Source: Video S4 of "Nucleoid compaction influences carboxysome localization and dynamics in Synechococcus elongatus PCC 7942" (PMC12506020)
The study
The authors image live cells of the rod-shaped cyanobacterium Synechococcus elongatus PCC 7942 in different growth and stress conditions. They ask how carboxysomes (protein compartments that fix carbon dioxide) are placed in the cell by the two-protein McdA/McdB system and by the nucleoid. McdA is a ParA-type ATPase that binds nucleoid DNA; its partner McdB sits on carboxysomes.

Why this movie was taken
It shows stationary-phase cells (batch culture left for several weeks without dilution, OD750 above 10), for comparison with exponential-phase cells. The strain carries mNeonGreen-McdA at its native locus and an extra copy of the Rubisco small subunit fused to mTurquoise2 (RbcS-mTQ), which marks carboxysomes. Cells lie on a BG11 agarose pad, 100x objective. Three panels, identified from their colours: left, McdA (yellow); middle, carboxysomes (cyan); right, merge. 21 frames; no clock is printed and the interval is not stated for this file (related kymographs cover 60 min). Scale bar probably 2 µm, as in the figures.

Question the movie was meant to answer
How is McdA distributed in stationary-phase cells, does its pattern change over time, and where are the carboxysomes meanwhile?

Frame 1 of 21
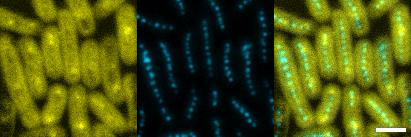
Each rod-shaped *Synechococcus* cell holds a set of carboxysomes, protein shells packed with Rubisco, which must be kept apart along the cell and shared between daughters. In the established model, ATP-bound McdA coats the nucleoid, and McdB on each carboxysome stimulates McdA's ATPase, releasing it from nearby DNA. The carboxysome then moves toward remaining McdA, so neighbours that deplete McdA between them drift apart. In growing cells, McdA has been reported to redistribute dynamically along the nucleoid. This movie asks whether that continues after weeks without dilution, when growth has slowed and energy and chromosome organization may have changed.

At the start, these cells still keep their carboxysomes ordered: RbcS-mTQ marks a near-single file along the long axis of most cells, with fairly regular gaps. A few rows contain a brighter or merged body, which could be a larger carboxysome or several too close to resolve. McdA fills most of each cell at a diffuse level, with modest enrichments along the axis, often toward one end and sometimes overlapping the carboxysome row. The diffuse pool is probably partly unbound McdA, though autofluorescence may contribute. One frame cannot tell whether these enrichments are travelling waves or stationary deposits, nor whether McdA is actively maintaining the spacing.

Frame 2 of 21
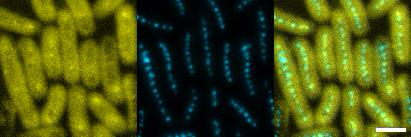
McdA is still mobile in these stationary-phase cells: its enrichments shift within one interval while the carboxysomes barely move. In one central cell, the compact McdA patch near one end gives way to a weaker band extending further along the axis, and in its neighbour an end-proximal focus fades. Elsewhere McdA persists near a pole, or appears more concentrated there, as in one of the lower cells. Because cells change in different ways, uniform bleaching or a focus shift across the field is an unlikely sole explanation, though noise limits the smaller differences.

The likely basis is that McdA is released from DNA, diffuses and rebinds elsewhere, implying some ATPase cycling continues. The RbcS-mTQ rows keep nearly the same order and gaps, so carboxysomes do not visibly follow each McdA shift. Their size, crowding around them or balanced McdA pulls from both sides could hold them in place. Two frames cannot show whether McdA oscillates or only fluctuates.

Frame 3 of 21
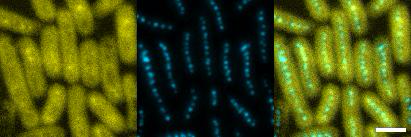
McdA has now relocated along most of the length of individual cells, strengthening the case for ongoing release and rebinding in stationary phase. In the left-central cell, the compact McdA focus at the lower end is gone, and an elongated enrichment lies over carboxysomes nearer the opposite end. Its right-hand neighbour shows the reverse, its enrichment shifting from the upper toward the lower half. Adjacent cells moving McdA in opposite directions argue against drift or focus change and suggest each cell redistributes its own pool.

McdB on the carboxysomes probably stimulates local McdA release, and a delay before McdA can bind DNA again would let it diffuse and accumulate where it is less depleted. The substantial diffuse signal remains throughout. RbcS-mTQ rows keep their order and spacing, so even this large McdA shift produces no obvious net carboxysome transport. A return swing is still needed to establish oscillation.

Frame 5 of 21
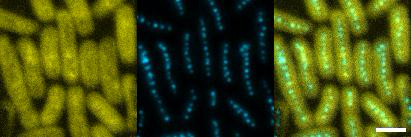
McdA keeps redistributing within individual cells, but unevenly: some pools build up, others disperse and some stay put. In the long central cell, McdA first gathers into a compact zone near the lower end. That zone then weakens, and a second enrichment appears closer to midcell, over the carboxysome row. This could be the start of a return, but it falls short of a full pole-to-pole swing. Its enrichment fades in one of the upper cells, while the left-central cell keeps its McdA mostly in the upper half, so neighbours are not in step.

Such build-up and dispersal fits local rebinding of McdA to DNA followed by release, probably stimulated by McdB on nearby carboxysomes. Random binding fluctuations remain possible. RbcS-mTQ rows keep their order, with only slight local shifts, including in the crowded cluster at the upper end of one right-hand cell. McdA therefore turns over faster than carboxysomes are repositioned.

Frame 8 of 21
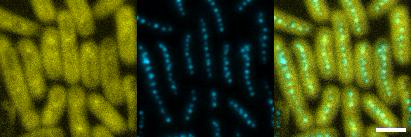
McdA now makes the return swing that was missing, most clearly in one cell. In the left-central cell, McdA first condenses over the upper end of the carboxysome row, then leaves it and gathers at the lower end, where it was when the movie began. Its right-hand neighbour does the opposite but more weakly: McdA peaks in the lower half, spreads to near evenness, then shows a small focus toward the upper end. One round trip suggests oscillation but does not establish a period. In the long central cell, the focus near midcell sharpens while the lower end weakens, then signal appears above midcell, as if the pool were working its way up the row. The lower-middle cell regathers McdA beside its lower carboxysome group, the same site it used at the start.

Probably McdB-stimulated release clears McdA from one stretch of DNA, and slow recovery of DNA binding lets it accumulate elsewhere. In the established model this cycle spends ATP, so these cells probably still have some, although ATP is not reported here. Carboxysome rows keep their order throughout, perhaps because alternating pulls average out.

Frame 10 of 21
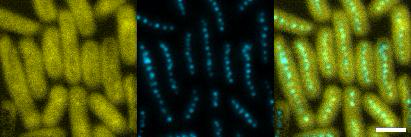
Most McdA pools let go during this interval, while one continues along its cell. The left-central cell and its right-hand neighbour lose the end-biased enrichments of their return swing and become nearly even, so neither yet shows a second cycle. In the long central cell, McdA tightens into a focus over the carboxysome row above midcell, then weakens and spreads slightly higher. Its pool was at the lower end in frame 4 and near midcell in frames 6 and 7, so this focus is probably the next stop in a stepwise climb rather than an isolated flicker. In the lower right cell, an end-proximal patch stretches along the carboxysome row before fading, whereas the upper right cell gains a patch in its upper half.

Where pools fade, McdA is probably leaving DNA faster than it rebinds in one place, feeding the diffuse pool. In the climbing cell, rebinding just ahead of a stretch cleared by McdB would carry the pool along the row. Carboxysome rows keep their order and gaps, so even a focus directly over them does not visibly pull them together.

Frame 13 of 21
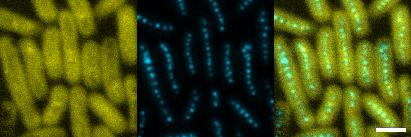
McdA rebuilds concentrated pools after the dispersal, so the near-even state was a pause between relocations rather than a shutdown. The long central cell completes its climb: McdA, at the lower end in frame 4 and higher at each later stop, reaches the upper pole, an almost full-length crossing in about seven frames. It then leaves quickly and ends with a compact zone just below midcell. The left-central cell gathers McdA along its upper half and then tightly near that end, opposite its last lower-end pool, consistent with another swing. Its right-hand neighbour concentrates McdA near midcell, then at the upper end, and evens out with at most a slight lower-half bias. In the lower-middle cell, a bright focus lasts two frames beside the lower carboxysome group, a site it has used before, then disperses.

McdA probably rebinds cooperatively or where recent depletion is weakest, then McdB strips it off. Dwell times and swing lengths differ between cells, so no shared rhythm is evident, though coarse sampling could hide one. Carboxysomes hold their rows, even beside the brightest focus, so their positions do not track individual McdA pools.

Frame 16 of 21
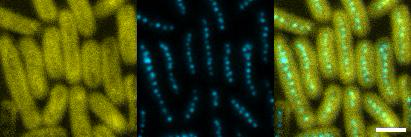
McdA crosses almost the whole length of one cell within three frames, the fastest end-to-end relocation so far. In the lower right cell it begins spread along the carboxysome row, condenses at the upper end, stretches back over the row, then collects at the opposite end. The left-central cell holds its upper-end pool for another interval before that pool disperses and the signal shifts to the lower half, extending its back-and-forth record. The long central cell loses its compact zone below midcell and ends with only a weak lower-end enrichment, while the lower-middle cell gathers McdA near its upper carboxysomes, after repeatedly using the lower group.

The intermediate stretched state suggests that McdA relocates by release and rebinding along the nucleoid, probably with McdB clearing DNA behind the pool, rather than as one intact cluster. Neighbours still keep different timing, so each cell redistributes its own pool. As McdA passes over the lower right cell's carboxysomes, they keep their order and nearly the same gaps, consistent with opposing pulls averaging out or with carboxysomes being too constrained to follow.

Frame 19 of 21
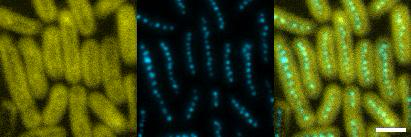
McdA returns abruptly to the upper pole of the long central cell, adding that cell to those whose pool moves back and forth. Its weak lower-end enrichment evens out and McdA stays spread, with at most a faint excess toward the upper end. A compact focus then forms within a single interval at the upper end of the carboxysome row, where McdA sat in frame 11 before its move to the lower half. Other pools linger: the lower right cell's stays near the lower end through most of the interval and only softens by the end, with no return yet, and the left-central cell keeps a weak lower-half bias. The short cell between the leftmost and lower-middle cells holds a lower-end focus for two frames, then loses it. In the lower-middle cell, the enrichment near the upper carboxysomes fades.

Long dwell and sudden assembly probably reflect cooperative McdA binding, with DNA-bound McdA recruiting more until McdB-stimulated release wins, although coarse sampling may exaggerate the abruptness. Carboxysomes keep their order and spacing, and the central row does not compact toward the new focus. The wide gap between the two carboxysome groups in the lower-middle cell also stays open.

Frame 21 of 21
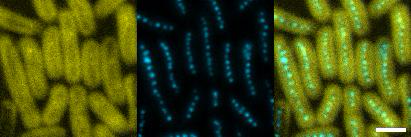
McdA pools are still forming and dispersing as the movie ends, with no sign of settling, although they are fainter than at the start. In the long central cell, the focus at the upper pole disperses within one interval, leaving a faint lower-half enrichment. A smaller pool then appears over the upper part of the carboxysome row. The left-central cell gathers McdA again near the upper end after its shift toward the lower half, the latest of several alternations between its ends. The lower right cell's pool weakens and spreads but stays slightly biased to the lower end, without a clear return.

Rapid dispersal probably reflects ATP-dependent McdA cycling, with McdB stimulating release, though neither ATP, DNA nor McdB is imaged. Carboxysomes still keep their order and nearly the same gaps: between the first and last frames most have moved only about 0.04 µm net, if the scale bar is 2 µm. These stationary-phase cells thus combine mobile McdA, which swings weakly and repeatedly in some cells without a demonstrable period, with almost static rows; whether McdA actively holds those rows in place would need a comparison without McdA.

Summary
In the established model, ATP-bound McdA coats nucleoid DNA, and McdB on carboxysomes triggers its release. Carboxysomes then move toward remaining McdA, which spreads them along the cell. With no clock or stated interval, times here are frame numbers.

These stationary-phase cells kept most of their McdA diffuse, with modest pools that formed, moved and dispersed. Pools shifted from frame 2, and neighbours moved theirs in opposite directions by frame 3. One cell made a clear return swing by frame 8, its neighbour a weaker one. In the long central cell a pool climbed stepwise from the lower end (frame 4) through midcell (frames 5–7) to the upper pole (frame 11). Many other pools had dispersed by frame 10, and some rebuilt by frame 13. The lower right cell moved McdA nearly end to end between frames 14 and 16. A polar focus returned in the long central cell at frame 19 and was gone by frame 20. Release and rebinding, probably driven by ATP and McdB, would explain this. RbcS-mTQ-marked carboxysomes stayed in near-single-file rows with little change in order or gaps.

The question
The movie answers partly. McdA is largely diffuse through the cell, with weak, changing enrichments near ends or over carboxysomes (frames 1, 3 and 16). Its pattern clearly changes, but the swings are shallow. The difference between a cell's two halves, divided by their sum, varied over a range of 0.05–0.21 in ten cells here, against 0.56–0.97 in four of five cells in the exponential-phase movie of the same strain design (Video S3); the fifth barely swung. Extra diffuse signal, including autofluorescence, could account for part of that gap. Growing cells are reported to oscillate robustly, with a 15.3 min period per 3.3 µm of length [PMC6328274]. Here back-and-forth movement is best supported in the left-central cell, which alternates ends at frames 1, 3–6, 8, 11–13, 16 and 21, then in the long central cell (frames 4, 11, 13 and 19). No cell's record is regular enough, over 21 frames, to distinguish a fixed period from slow random fluctuation. Some cells hardly change. Carboxysomes meanwhile remain in ordered axial rows (compare frames 1, 10 and 21). Neither McdB nor the nucleoid is imaged, and there is no McdA-free control, so the movie cannot show what causes the weak pattern or whether McdA maintains the rows.

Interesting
1. Carboxysomes barely respond to passing McdA pools, but this is not special to stationary phase. In Video S3, rows also keep their order under far stronger swings, and gaps between neighbours change by a similar 8% or so in both movies. Net carboxysome displacement is about half as large here (roughly 0.04 against 0.08 µm, taking both bars as 2 µm), from few cells. Opposing pulls that cancel would explain rows holding still in both states; a crowded cytoplasm or compact nucleoid might add to it in stationary phase. I am confident of the weak response, not its cause. Depleting McdA in each growth phase while tracking carboxysomes and stained DNA would separate these ideas.

2. Some irregularities persist: an especially bright RbcS-mTQ body in the leftmost long cell and a wide gap in the lower-middle cell. The crowded upper end of a right-hand row is less fixed: its bodies shift from a sideways cluster toward a line. The bright body could be one enlarged carboxysome or an unresolved cluster; the gap could separate nucleoids or mark two abutting cells. Super-resolution or electron microscopy with DNA and membrane stains would help.

3. McdA pools fade relative to the cell average, with unevenness across cells falling by about a third while mean signal falls about 11%. In Video S3 the swings also die down as the signal falls about 40%. Imaging may therefore damp McdA cycling, or bleaching of the reporter over a steady background may hide it; confidence in either is low. Measuring pool-to-diffuse ratios at different light doses would test this.

